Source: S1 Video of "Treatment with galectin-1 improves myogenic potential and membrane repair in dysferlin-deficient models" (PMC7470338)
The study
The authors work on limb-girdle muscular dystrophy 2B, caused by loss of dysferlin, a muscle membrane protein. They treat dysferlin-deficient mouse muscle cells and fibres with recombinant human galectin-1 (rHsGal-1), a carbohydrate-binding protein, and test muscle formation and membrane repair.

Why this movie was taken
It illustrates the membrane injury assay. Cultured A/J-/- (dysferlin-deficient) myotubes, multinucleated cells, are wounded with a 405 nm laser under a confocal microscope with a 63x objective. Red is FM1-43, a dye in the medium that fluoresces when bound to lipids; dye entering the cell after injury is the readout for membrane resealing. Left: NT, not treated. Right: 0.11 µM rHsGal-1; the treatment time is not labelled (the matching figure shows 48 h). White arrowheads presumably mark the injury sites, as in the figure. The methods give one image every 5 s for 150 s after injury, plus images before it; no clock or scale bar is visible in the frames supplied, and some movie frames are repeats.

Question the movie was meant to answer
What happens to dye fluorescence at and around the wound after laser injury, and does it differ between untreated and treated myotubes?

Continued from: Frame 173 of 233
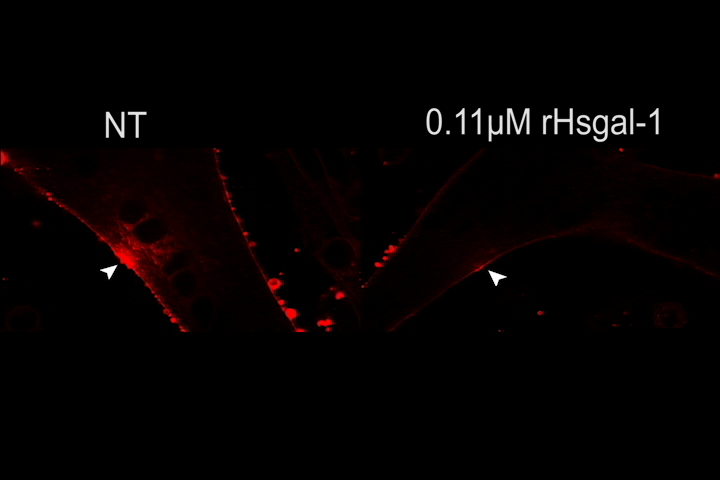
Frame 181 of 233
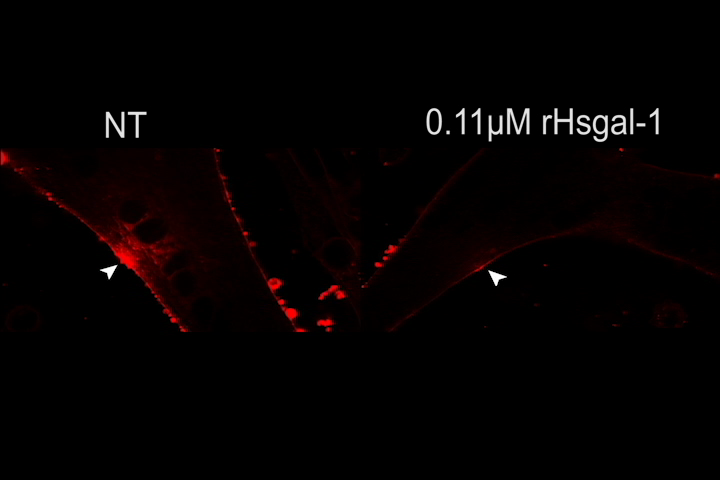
The untreated myotube's wound region is now close to level: its one new image adds about 1% in the fan, about half a per cent in the core and about 2% in the far cytoplasm. One small step cannot separate the approach to a plateau from slow loading.

The one clear change lies outside the wounded cells. A chain of brightly stained bodies appears in a single step beside a neighbouring cell, next to a stained body already there, while a free particle nearby fades. The chain is probably lipid-rich debris drifting into focus, since nothing was seen budding from either membrane. The large ring-shaped body on the untreated sarcolemma stays put, as expected of an attached bleb or vesicle.

That neighbour, which has no marked injury, also shows a faintly outlined oval, so weak internal staining alone need not mean laser damage. Its staining has stayed level since the start, however. The galectin-1-treated myotube's haze has grown from its arrowhead and gains about 4% here, which makes dye entry through a wound the better explanation.

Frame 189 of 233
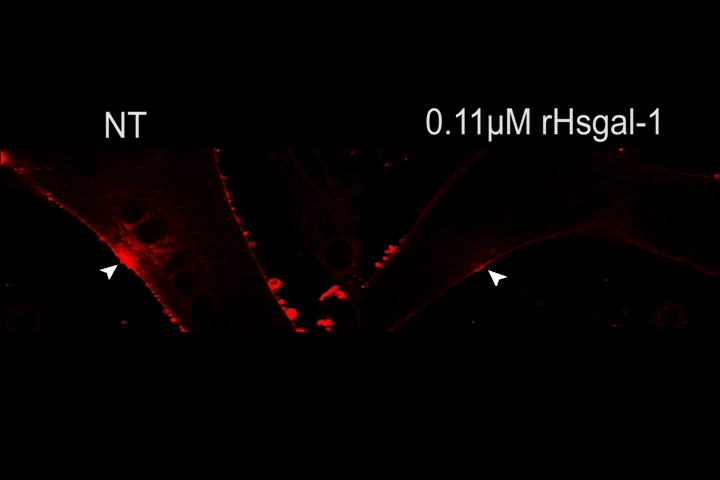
The untreated myotube's wound core and the grainy membranes beside it are level in the one new image, the first step in which neither gains. The dimmer cytoplasm farther off still brightens by about 5%. Dye moving outward from a loaded region would do this, and the core need not fade visibly if it holds far more dye than it gives up, or if a small leak replaces what leaves. Late resealing and a slow leak therefore both remain possible.

The stained chain beside the neighbouring cell persists, but its separate bodies now look like a smoother rod, still in nearly the same place. It is therefore probably loosely attached or settled rather than drifting freely. A small rotation or focus change explains the new shape more simply than fusion of vesicles would.

Particles around the galectin-1-treated myotube move in about two steps while its bright edge stays level. Its wider interior gains a few per cent, so dye it has already admitted, or a trickle still entering, keeps spreading.

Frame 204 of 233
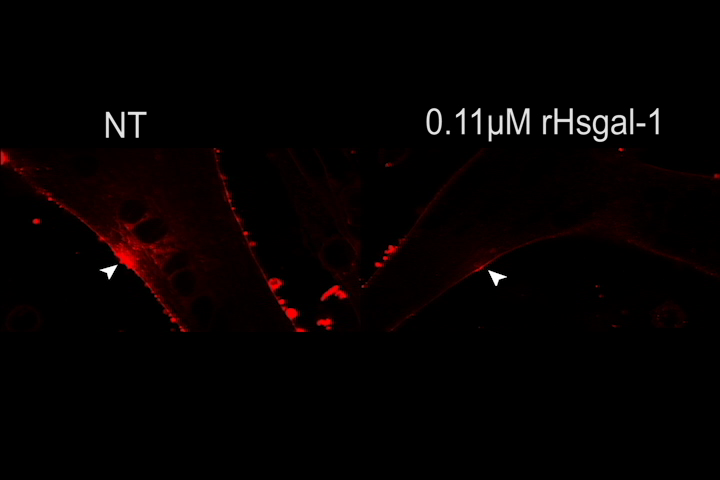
The untreated myotube's wound core and fan stay nearly level, within about 1%, but its far cytoplasm brightens by roughly a tenth over two new images, about 10 s. The wound region has thus reached a plateau that the rest of the cell has not. Late resealing with trapped dye still spreading would look like this. The cell's total signal in this plane also rises by about 3%, which a slow leak or dye arriving from other depths could supply.

A strongly stained particle appears well away from the untreated sarcolemma, after a faint blur near the same place. It is therefore probably debris drifting into focus, not membrane shed by the wound. Because FM1-43 binds lipid reversibly, its brightness suggests that the medium still holds ample dye, so dye depletion is an unlikely reason for the level signal at the wound.

The galectin-1-treated myotube's bright edge and haze gain about 2%, and its wider interior slightly more, while nearby particles change. Its slow uptake has not clearly ended.

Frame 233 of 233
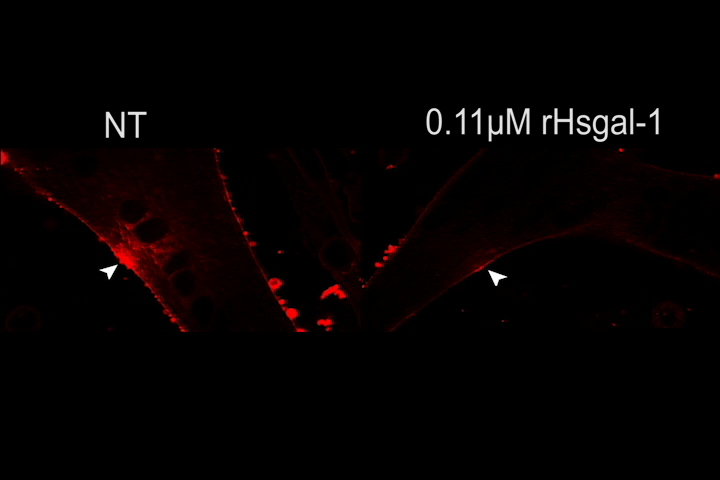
Neither myotube has stopped brightening by the end. In the untreated cell the wound core and fan are level over three new images, about 15 s, but the far cytoplasm gains over a tenth and the total signal about 4%. The strongly stained particle near that cell drifts slightly, blurs and fades while the sarcolemma stays sharp, confirming that it was loose debris leaving focus.

The untreated cell therefore took up most of its dye early, slowed, and levelled off only at the wound while dye kept spreading. It ends with heavily stained membranes there, a steep fall-off around a row of probable nuclei, and a knobbly sarcolemma that bulges slightly outward compared with the start. Dysferlin loss would be expected to delay closure; a late seal with dye still redistributing fits, but so does a small persistent leak.

The galectin-1-treated myotube ends with a bright edge, a stained body just inside it and a haze that still gains about a tenth here. It holds far less dye throughout, the difference expected if galectin-1 aids resealing, perhaps by cross-linking surface sugars, though this movie shows no such mechanism. With one cell per condition and no measure of wound size, the cause stays open.

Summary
An intact sarcolemma keeps out FM1-43. A tear lets the dye reach internal membranes, where it binds and fluoresces. The untreated cell changes in 30 separate images, which fits one every 5 s; the treated cell has about 59, so it was imaged or played at a different rate and times cannot be matched between the cells.

The untreated dysferlin-deficient myotube had a small patch at its wound in frame 1. Dye there more than doubled by frame 17 (about 10 s), and by frame 63 (about 35 s) it had a bright core and an inward fan. Total signal in the cell then kept rising at a falling rate. Core and fan levelled off only from about frame 185 (about 115 to 120 s), while dye still spread through distant cytoplasm to the end, outlining a row of dark ovals, probably myonuclei.

The galectin-1-treated myotube also took up dye: its edge at the arrowhead brightened by frame 17, a haze grew inward, and both kept rising slowly to frame 233. The sarcolemma farther along this edge, and an unmarked cell beside the untreated one, stayed nearly level.

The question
The movie answers this partly. After injury, FM1-43 rises at the wound and spreads inward in both cells, but the gain in mean internal brightness is about four times larger in the untreated one as displayed. Less dye entry is the result expected from better resealing. In later work, human dysferlin-deficient myotubes treated with the same dose ended with 79% less fluorescence (PMC8621416).

The movie does not establish that cause. It shows one cell per condition, the untreated cell already had a patch in frame 1, and wound size is unknown. The treated cell's uptake is small and nearly steady, with no plateau to mark closure. The untreated wound's late levelling could be a seal or a balance between leak and spread.

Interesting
1. *Dye travels far from the untreated wound, even after the wound itself levels off.* By frame 233 a row of about five probable nuclei is outlined. Dye may move along connected membranes or by unbinding and rebinding. I am confident of the spread, not the route. Removing external dye shortly after injury would separate redistribution from leakage; a nuclear stain would identify the ovals.

2. *The treated wound keeps a compact bright edge, and a distinct stained body appears just inside it (clear by frame 111).* These could be a membrane patch and internalized membrane, or simply a small injury beside an organelle. Confidence is low. Imaging labelled galectin-1 and annexin with FM dye, after calibrated wounds, would test this.

3. *Stained beads line the untreated sarcolemma from frame 1, a clump on the treated cell's far edge brightens and enlarges, and the untreated wound edge becomes knobbly and bulges slightly outward.* The beads may be shed vesicles or adhering debris; the bumps may be damaged membrane. I am confident they exist, unsure of their origin. A genetically encoded membrane label and counts across many unwounded and wounded cells would test whether the myotubes shed them and whether galectin-1 alters this.

